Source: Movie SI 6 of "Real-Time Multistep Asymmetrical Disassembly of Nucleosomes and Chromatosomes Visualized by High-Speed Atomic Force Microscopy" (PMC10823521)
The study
The authors deposit single nucleosomes, chromatosomes (nucleosomes with linker histone H1) and partial particles on bare mica and film them in buffer, following the histone core and the DNA at the same time.

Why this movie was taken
It belongs to the description of de novo tetrasomes, particles assembled directly from purified recombinant human H3.3·H4 tetramers and DNA, without H2A·H2B. The DNA carries the 601 positioning sequence between two arms of unequal length, probably 200 and 100 bp (the template is not stated for this movie). There is no fluorescence: colour shows height above the mica, from dark (low) to blue, then green (high); the bar at right is marked 1 and 2, presumably nm. In general the histone core is a compact raised body and the DNA a thinner, lower strand. Single panel, scanned in tapping mode at room temperature. HS-AFM in the study ran at 1 or 2 frames per second; the rate here, the elapsed time and the lateral scale are not given.

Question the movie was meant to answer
How do the histone core and the two DNA arms of a single tetrasome behave over time?

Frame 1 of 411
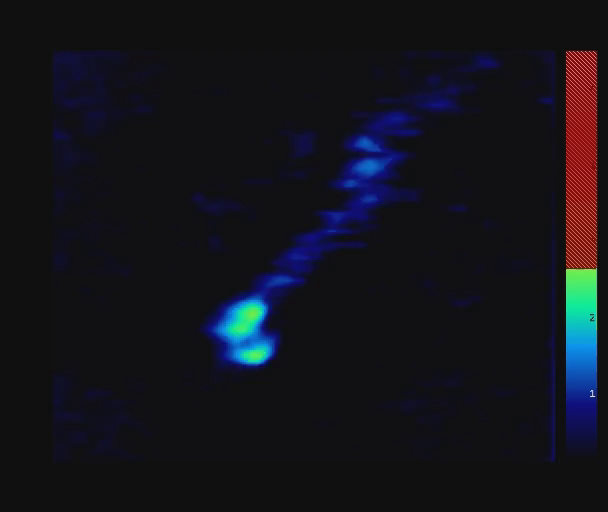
The particle is a tetrasome, the first intermediate of nucleosome assembly: two H3.3·H4 dimers joined through their H3 subunits and gripping the middle of the 601 DNA. In other work such a tetramer organises roughly 70-80 bp, less than a full turn. Without H2A·H2B nothing clamps the DNA on either side, so both arms should be long and free to swing, held to the core by basic histone surfaces and to the mica by weak, reversible contacts. The experiment asks whether the core stays put and intact, and how each arm moves around it.

Here the core is bound to the mica as a compact body with two peaks above 2 nm, separated by a lower saddle. These could be the two halves of the tetramer, but DNA bent over or pressed against the protein would look similar. One arm leaves the upper peak and runs outward, nearly straight, at about 1 nm. Its broken, sideways-smeared trace suggests that it shifts between successive scan lines, so it is only loosely adsorbed, while the core is sharply defined. No second arm is resolved; it is probably folded against the core, perhaps forming the lower peak, or moving too fast to trace. One frame cannot decide.

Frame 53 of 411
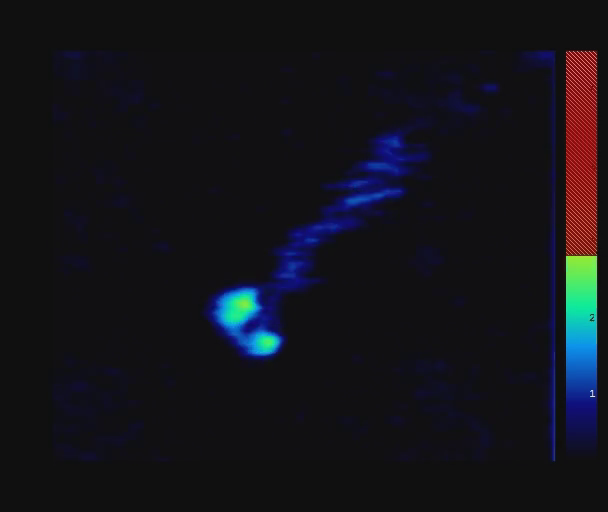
The tetrasome stays assembled, but its core is not rigid: the smaller peak repeatedly changes position against the larger one. It first sits apart, joined only by a narrow neck, then packs tightly alongside as the particle's top rises to about 3 nm, then opens again to leave a low gap between the peaks. These reversible changes suggest a flexible connection rather than disassembly. The small peak is about twice as tall as the free arm, so it is not a single bare duplex lying flat. It could be one H3.3·H4 dimer hinging at the H3-H3 interface, or the short DNA arm folded or crossed against histone.

The long arm stays attached while it straightens, kinks and straightens again, as expected for DNA held weakly to mica. A faint strand now runs from its root toward the small peak, so my earlier reading that the arm leaves only from the larger peak is less certain. The second arm is still not resolved.

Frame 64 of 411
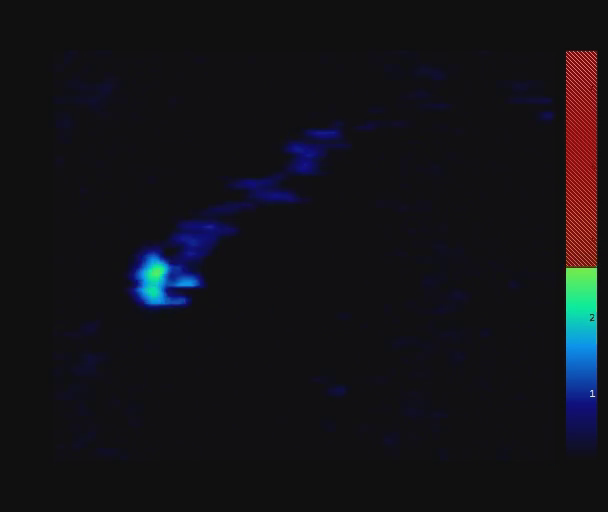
The tetrasome keeps both lobes and its long arm, but the connection between the lobes keeps flexing. The small lobe packs against the large one, then reopens into a C with a low bridge on the side away from the arm. In the current frame it breaks into separate streaks of about 1.5 nm, probably because it moves while the tip scans it or briefly loses surface contact; imperfect tip tracking could add to this. The larger body remains well resolved, so this is not evidence that a histone dimer has left. A hinging H3.3·H4 dimer and a mobile, folded short DNA arm both remain possible.

The faint strand between the arm's root and the small lobe reappears only intermittently, so the DNA path through the core is still uncertain. Core and arm end up displaced by more than one particle width, nearly all of it between the previous frame and this one, with the arm still attached. The core's top drops from about 2.9 to 2.5 nm in the same step. So sudden a joint move fits a reset of the scanned area and imaging conditions better than the tetrasome sliding on the mica, and it gives no sign of histone loss.

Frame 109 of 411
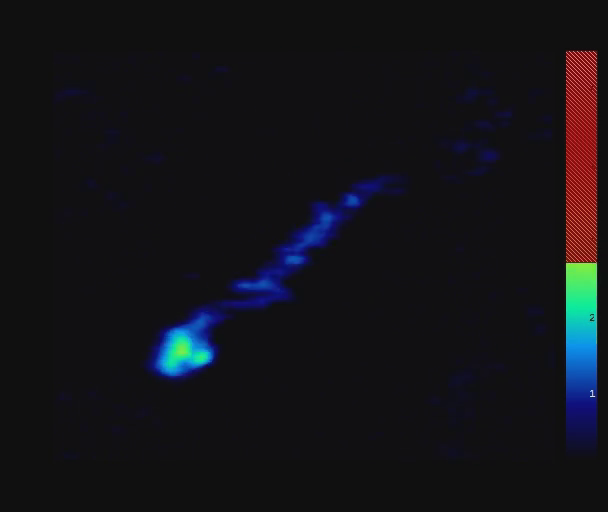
The tetrasome's small lobe survives and folds back against the large one, confirming that the broken streaks in the last note came from brief motion or poor scanning, not loss of a histone dimer. It first reforms as the tip of a clear C-shaped hook, opens and shuts a few more times, then closes the gap and stays packed alongside, shifting along the large lobe toward the arm's root. The particle's top stays near 2.3-2.7 nm, so the lobes settle side by side rather than one climbing onto the other. The core's footprint is also smaller for most of this stretch, but height is lower too and both recover together at a late jump in position, so imaging probably explains much of it. A dimer rotating about the H3-H3 interface could produce the folding, but so could a folded short DNA arm settling on basic histone surfaces.

The long arm pivots about its root and bends at changing places, while its outer end is traced only faintly. With no H2A·H2B to hold flanking DNA, that freedom is expected. Core and arm shift together, back and forth and finally farther, so sliding remains possible, but scan offset is not excluded. No separate second arm is resolved.

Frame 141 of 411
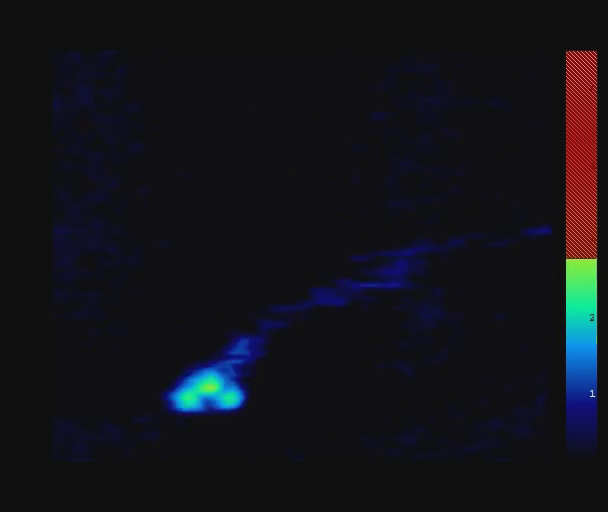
The tetrasome's core goes through its widest opening so far, and its longest, before reclosing. The lobes part into a C, the small lobe moves out and then stays apart for about 20 consecutive frames before it returns to pack alongside. Meanwhile only a low bridge of about 1-1.3 nm joins the lobes, in many views resolved as two thin strands with a gap between them. Those strands are about as high as the free arm, so they are probably DNA, and a pair suggests that it runs out to the small lobe and back. A simple hinge at an intact H3-H3 interface now explains the stretch less well: either two H3.3·H4 dimers separated for a sustained time while looped DNA held them together, or the small lobe is something else, such as folded short-arm DNA. Its height above 2 nm when fully apart rules out a single flat duplex.

The closed core now shows three peaks. The large lobe was already elongated, so the extra peak probably reflects rearrangement within it, not added histone.

The long arm pivots and frays but never detaches, so DNA flanking the core remains mobile while the particle opens and closes. The second arm remains unresolved.

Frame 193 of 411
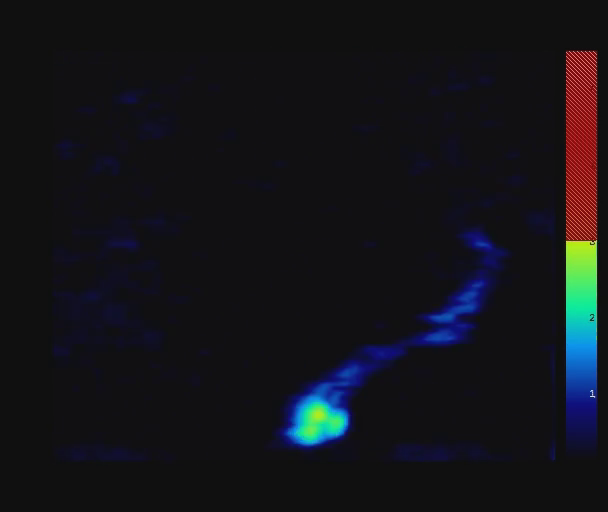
The tetrasome stays closed and becomes more compact after its wide opening. The small lobe still parts briefly from the large one at a notch, then nestles into its flank, and the core ends as a tight triangle of three peaks reaching about 3 nm. Recovery from that stretch weakens the case for a permanent split of the tetramer. Reversible separation of H3.3·H4 dimers held by DNA remains possible, as does a folded short arm rebinding histone. The third peak fades and returns, so it probably marks internal rearrangement or folded DNA.

The long arm remains attached, alternating between smooth curves and sharp kinks as its weak mica contacts shift. Its root is at times broad and split, with part leading toward the small lobe. The second arm might lie there, but motion between scan lines could look the same.

Late on, core and arm jump more than one core width together, the arm's main bend moving almost equally. That favours a scan-area shift or drift over the core sliding along its DNA.

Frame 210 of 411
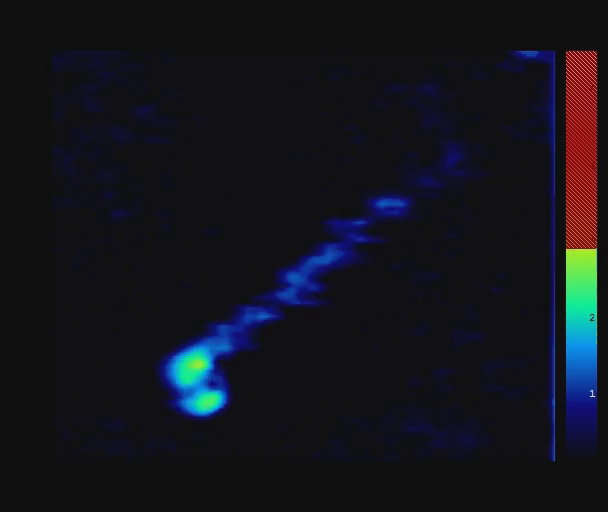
The tetrasome opens again, so its compact triangle was a temporary state. The core first becomes a single tall body, with a band about 1.5 nm high running out of the scanned area. The small lobe is probably out of view there, so its absence is not loss. Once back in view, the lobes stand well apart, joined by a bridge of about 1.4-1.8 nm on the side away from the arm, then draw partly together and part again more than once without merging. The third peak is gone, but the top keeps varying between about 2.6 and 3 nm and is about 2.8 nm now. The opening therefore spreads the parts sideways without flattening the large lobe.

A faint strand now also links the arm's root to the small lobe, enclosing a small gap. DNA could be passing between two separated H3.3·H4 dimers, but a looped short arm fits too. No free second arm is resolved.

The long arm bends sharply, doubles back in places, then extends nearly straight, still attached. Core and arm shift together across the field, so sliding along DNA is not shown.

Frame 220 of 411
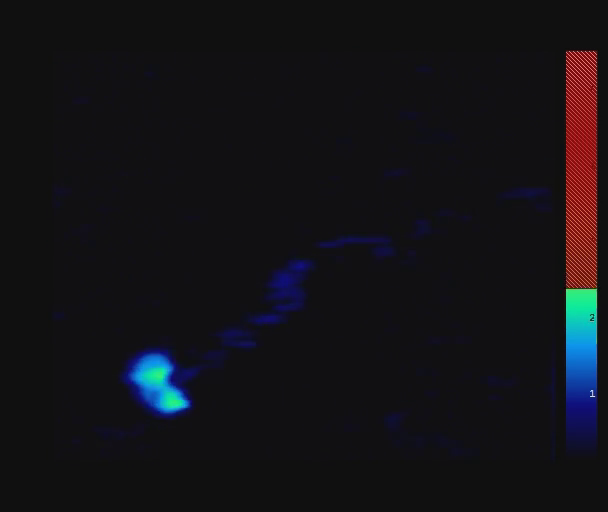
The tetrasome closes and reopens once more, so the separated state again gives way to a closed one. The small lobe moves back against the large one, which shuts the gap between them. It stays packed there through several views, then swings out through a C. The core ends as two lobes of nearly equal size and height joined by a broad saddle, without the thin strand of the widest opening. This symmetry fits two H3.3·H4 dimers flexing about their H3-H3 interface somewhat better than one histone body plus folded DNA, but does not exclude a short arm packed on histone.

The core's top stays mostly between 2.4 and 2.8 nm and reaches its lowest, about 2.3 nm, only in the current frame. The arm is also faint there, so changed tip contact or height baseline may explain much of this, rather than flattening or histone loss.

The arm's root has moved from the large lobe's tip to face the notch, where its trace is faint, probably because the core has turned or DNA has shifted across it. Farther out, the arm kinks into an S. No second arm is resolved.

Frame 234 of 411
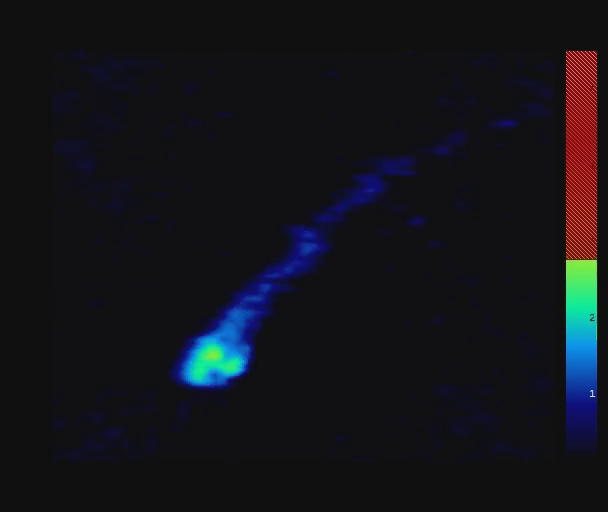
The tetrasome goes through another full opening and recloses, so wide separation of its lobes is a recurrent, reversible state. The lobes first pack together, then the small one moves well out and stays apart for about ten frames. The bridge between them thins to about 1 nm, with a fainter strand at times on the arm side. The small lobe then returns through a C into a compact core with three peaks around a shallow dip. My last note's preference for a simple hinge at the H3-H3 interface now looks too strong: the thin link fits H3.3·H4 dimers tethered by DNA, or a looped short arm, at least as well.

The core's top recovers to about 2.6 nm in the next frame and 2.9 nm two frames after that, so the earlier low reading was not histone loss.

The arm's root returns to the large lobe's tip and ends broad and about 1.5 nm high, higher than the outer arm. The short arm may be folded beside it there, or the duplex may be lifted by histone; motion during scanning could add width. No free second arm is resolved.

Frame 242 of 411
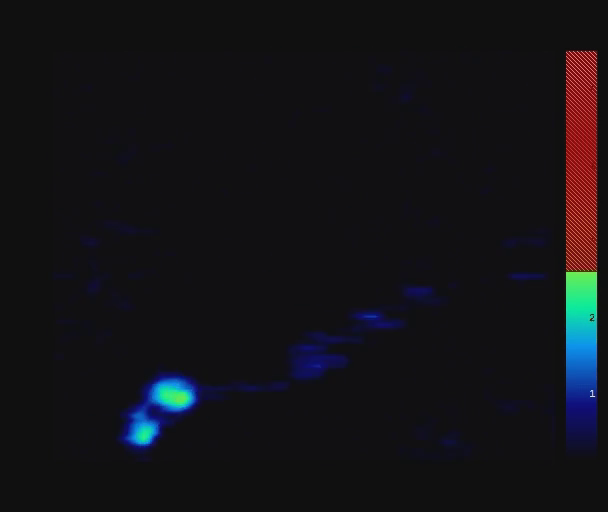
The tetrasome opens yet again, and this time the core also turns on the mica. The compact triangle parts into a C, partly closes, then spreads until the lobes are joined by a thin strand about 1-1.3 nm high. A fainter strand beside it encloses a small gap. Both lobes stay above 2 nm, so no histone loss is evident. Paired strands fit DNA running between separated H3.3·H4 dimers, or a short arm looped out and back.

Between the C and the final state, the lobe axis and the arm's root swing the same way by roughly 50 degrees, ending with the small lobe nearly opposite the arm. A scan shift cannot rotate a particle, so the core probably released some surface contacts and re-adsorbed while still holding its DNA. The accompanying displacement remains ambiguous.

The broad, raised arm root thins, returns, then becomes a faint low thread, so whatever thickened it was transient. The long arm stays attached but is patchily traced, and no free second arm is resolved.

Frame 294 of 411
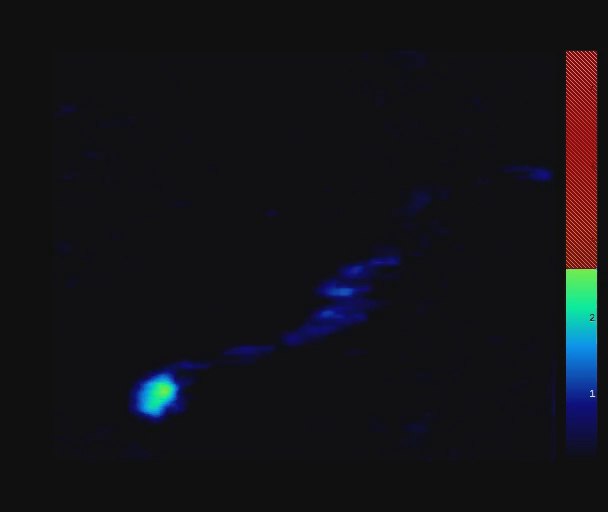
The tetrasome turns back, recloses and, apart from one partial loosening, stays closed, ending with its smallest footprint so far. At first the lobes remain wide apart on a thin link for about a dozen frames, still in the turned position. Then the lobe axis swings back by about 60 degrees and the arm follows within a few frames, so the earlier turn on the mica was reversible. The small lobe packs in and the core's top rises from about 2.4 to nearly 3 nm. The core loosens into an elongated, several-peaked body about 2.5 nm high.

About 20 frames before the end it tightens, within two or three frames, to an oval with one or two close peaks, and its footprint and volume fall by about a quarter. The top remains near 2.65 nm and the arm is no fainter, so weaker imaging does not explain this. The oval has about the volume the large lobe alone had during earlier openings, and earlier closures left a larger core. That favours loss of the small lobe, an H3.3·H4 dimer or folded DNA, over simple packing. No departing piece is seen, so hidden overlap remains possible; reopening would support it.

The long arm ends shallower than when the core reclosed, still attached. Its thicker stretch moves from near the root to farther out, so it is not clear evidence of a second arm lying alongside.

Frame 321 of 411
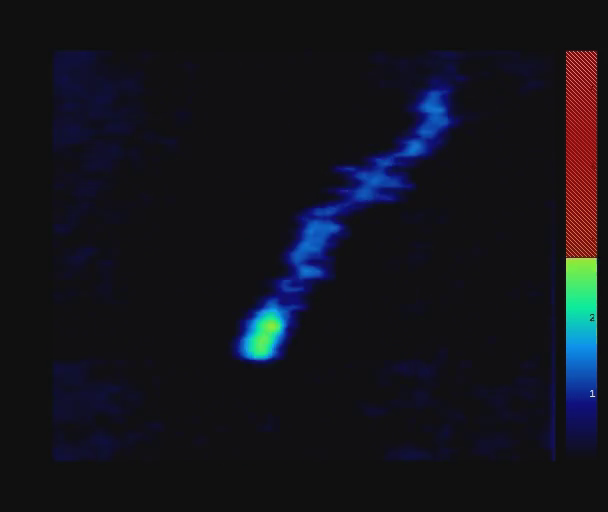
The tetrasome stays closed throughout: the wide opening that used to recur does not appear here. Its core remains a compact oval with one or two close peaks, its top varying between about 2.4 and 3.1 nm. Its usual footprint stays near that of the former large lobe, about a quarter below the last closed two-lobed core. Either the two H3.3·H4 dimers have settled into an unusually tight state, or a dimer or folded DNA has been lost. The core broadens in isolated frames, once with two distinct peaks, but too briefly to show that both parts remain; only reopening would settle it. For several frames it lies partly outside the scanned area, so its shape is incomplete there. The current core has a sharply cut outer edge, probably from a jump during scanning, so its elongated shape may be incomplete too.

The long arm remains the mobile part. It flattens outward, then steepens by roughly 30 degrees late on, when the core's long axis also comes nearly into line with it; DNA and core may be turning together on the mica. The arm now reads about 1.2-1.4 nm, but the background is also raised in places, so pairing with the second arm is not shown.

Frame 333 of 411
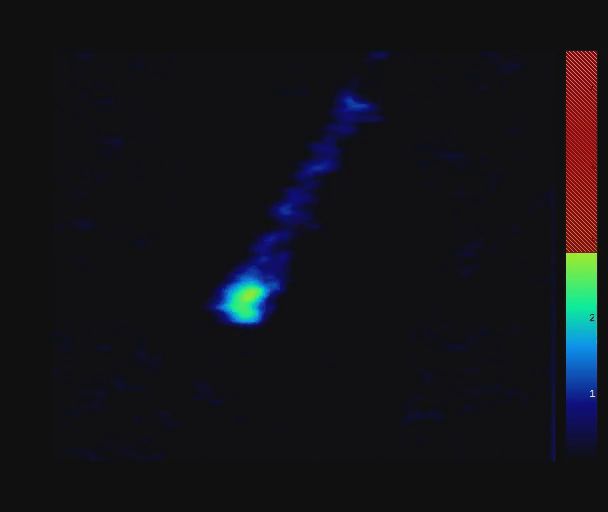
The tetrasome stays closed, with only small shape changes in its core. The core stays a compact oval, briefly pinching into two touching peaks, and its top holds at about 2.6-2.9 nm. In the current frame it broadens, with a side notch and a low shoulder near the arm's root. This could be a modest loosening of two remaining H3.3·H4 dimers, or of one part plus folded DNA, but a change confined to one frame could also be motion during scanning. It is not a reopening, and does not settle whether one part was lost. The rounded outlines along the way show that the cut edge in the last note hid little of the core.

The long arm bends and smears midway, then straightens and steepens. Core and arm root often tilt alike, as expected if histone-bound DNA turns with its core. The arm is back near 1 nm on a cleaner background, so its earlier higher reading was probably a baseline effect, not a paired second arm. Its root now looks broad and faintly split, perhaps DNA slackening off the histones, but no second arm is resolved.

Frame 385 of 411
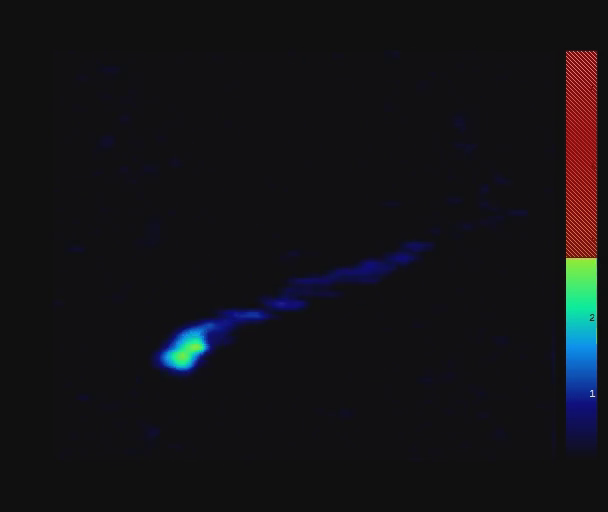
The tetrasome stays closed, and the loosening in the last note did not develop into a reopening. The core's side shoulder disappears and it draws in to a narrow oval, mostly about 2.4-2.6 nm high, which persists until late, when the core recovers to about 2.7-2.8 nm and shows two close peaks. The narrowing begins as the whole particle jumps across the field and the arm's trace also weakens, so imaging may account for much of it and it is not fresh evidence of loss. Either two H3.3·H4 dimers have locked into a compact state, or one part was lost around the earlier shrinkage. The earlier large lobe sometimes showed internal peaks of its own, so twin peaks do not prove that both parts survive.

The long arm smears and kinks, then swings outward by roughly 30 degrees. The core's long axis tends to be steeper when the arm is, but it fluctuates widely and does not clearly follow the swing; DNA and core are probably only loosely coupled on the mica. Core and arm also shift together, and for several frames the core lies partly out of the scanned area, so sliding along DNA is not shown. No second arm is resolved.

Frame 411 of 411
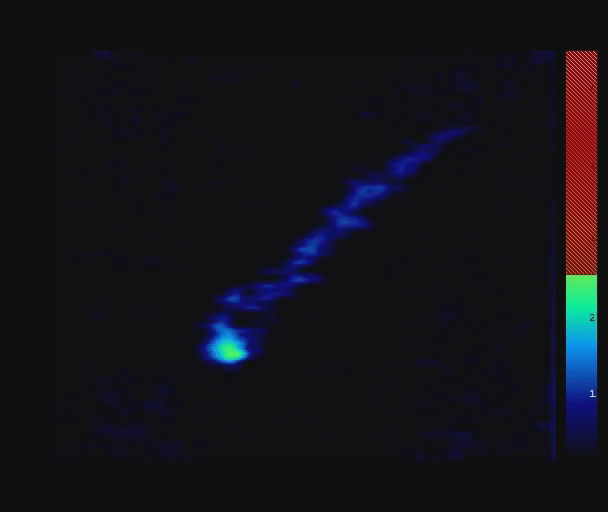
The tetrasome ends the movie still bound to its long arm, with its core closed and much smaller. The core first bends into a crescent, then shows two joined peaks. About halfway through this stretch it drops within one frame to a single-peaked body, and its volume stays roughly a third lower. Its top still varies between about 2.3 and 2.9 nm and the arm is no fainter, so this is probably a real change in the core: histone lost, or DNA unwrapped from it. Histone-height material clearly remains, but whether both H3.3·H4 dimers do is unresolved. One frame near the end shows the core stretched into two low joined parts before it is compact again.

As the core first becomes single-peaked, a faint low strand extends from the side opposite the long arm, the best candidate yet for the second arm. It is seen for about four frames, shrinks to a stub and is gone by the end. Its timing suggests that short-arm DNA peeled off the histones as the core shrank, which would fit a folded arm contributing to the core before; patchy background nearby keeps this tentative.

The long arm steepens, flattens and steepens again, finally leaving the core through a sharp hook beside a small gap. Its DNA near the core is probably loosening or bending there, as expected without H2A·H2B to clamp it.

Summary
A tetrasome is a histone H3.3·H4 tetramer gripping the middle of its DNA. With no H2A·H2B to hold the flanking DNA, both arms should be free to move. This particle kept a histone-height core (top mostly 2.4-2.9 nm) and one long arm through all 411 frames; elapsed time is unknown, so I give frame numbers.

At frame 1 the core had two lobes. Until frame 255 it cycled between compact forms, such as the three-peaked core at frame 141, and open ones, such as the broad-saddled pair at frame 220. It stood wide open around frames 3-12, 113-134, 200-203, 223-232 and 238-254, joined at its thinnest only by strands about 1 nm high, probably DNA; its longest closed stay was about 136-199. At frames 275-277 the core shrank to an oval, with about a quarter less footprint and volume. It never opened widely again, shrank once more at frame 398 and ended single-peaked. The long arm bent, kinked and swung throughout, but never visibly detached.

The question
The movie answers this partly. The core remains histone-bound but is not rigid: it opens and recloses repeatedly, turns by roughly 50 degrees between frames 240 and 241 and turns back at 255, then stays compact from 276. Whether the final core still contains both H3.3·H4 dimers is unresolved, though its volume argues for some loss. The long arm is mobile throughout, extended at frame 1, S-shaped at 220 and hooked at its root at 411. The short arm is never clearly followed. In another movie of the study (SI 5, presumably a purified tetrasome) both arms leave side by side, giving a stretch with about twice the outer strand's cross-section; here no such clear step exists, so the short arm does not lie steadily along the long one. A faint strand opposite the long arm, frames 398-401, is the only candidate. Core and arm often jump together within a single frame, as a scan offset would, so sliding is not shown.

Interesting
1. The lobes separate reversibly across one or two DNA-like strands, once for about 20 frames. H3.3·H4 dimers might part at the H3-H3 interface while looped DNA tethers them, or a folded short arm might unfold from histone. In other work the dimers are proposed to rotate at this interface when tetrasomes flip handedness (PMC4623960). The large lobe holds roughly two thirds of the volume, so two equal dimers are not obvious; a second tetramer, as in the H3-H4 octasome (PMC13085070), is another possibility. I am confident of the cycling, but not of its cause. Comparing H3-H3 crosslinked tetramers with short-arm-less DNA would help separate these.

2. Wide opening stops after frame 255. The later shrinkage, at frames 275-277, leaves about the large lobe's volume, although height and arm signal do not fall, and earlier closures had left a larger core. Loss of a dimer or folded DNA is therefore more likely than packing alone, but no departing piece is seen. At frame 398 volume falls again by over a third as the opposite strand appears, as if DNA peeled off or histone left. Confidence that the behaviour changed is moderate, because this is one particle. Volume measurements over many particles, with H3.3·H4 dimers labelled by a height tag, could test for loss.

3. The open core turns with the arm's root at frame 241 and back at 255. Later, core and arm angles agree only moderately (rank correlation about 0.4), with neither leading. They may share weak mica contacts, but DNA torque on the core is not shown; correlating both angles across arm lengths and mica adhesion strengths would test it.

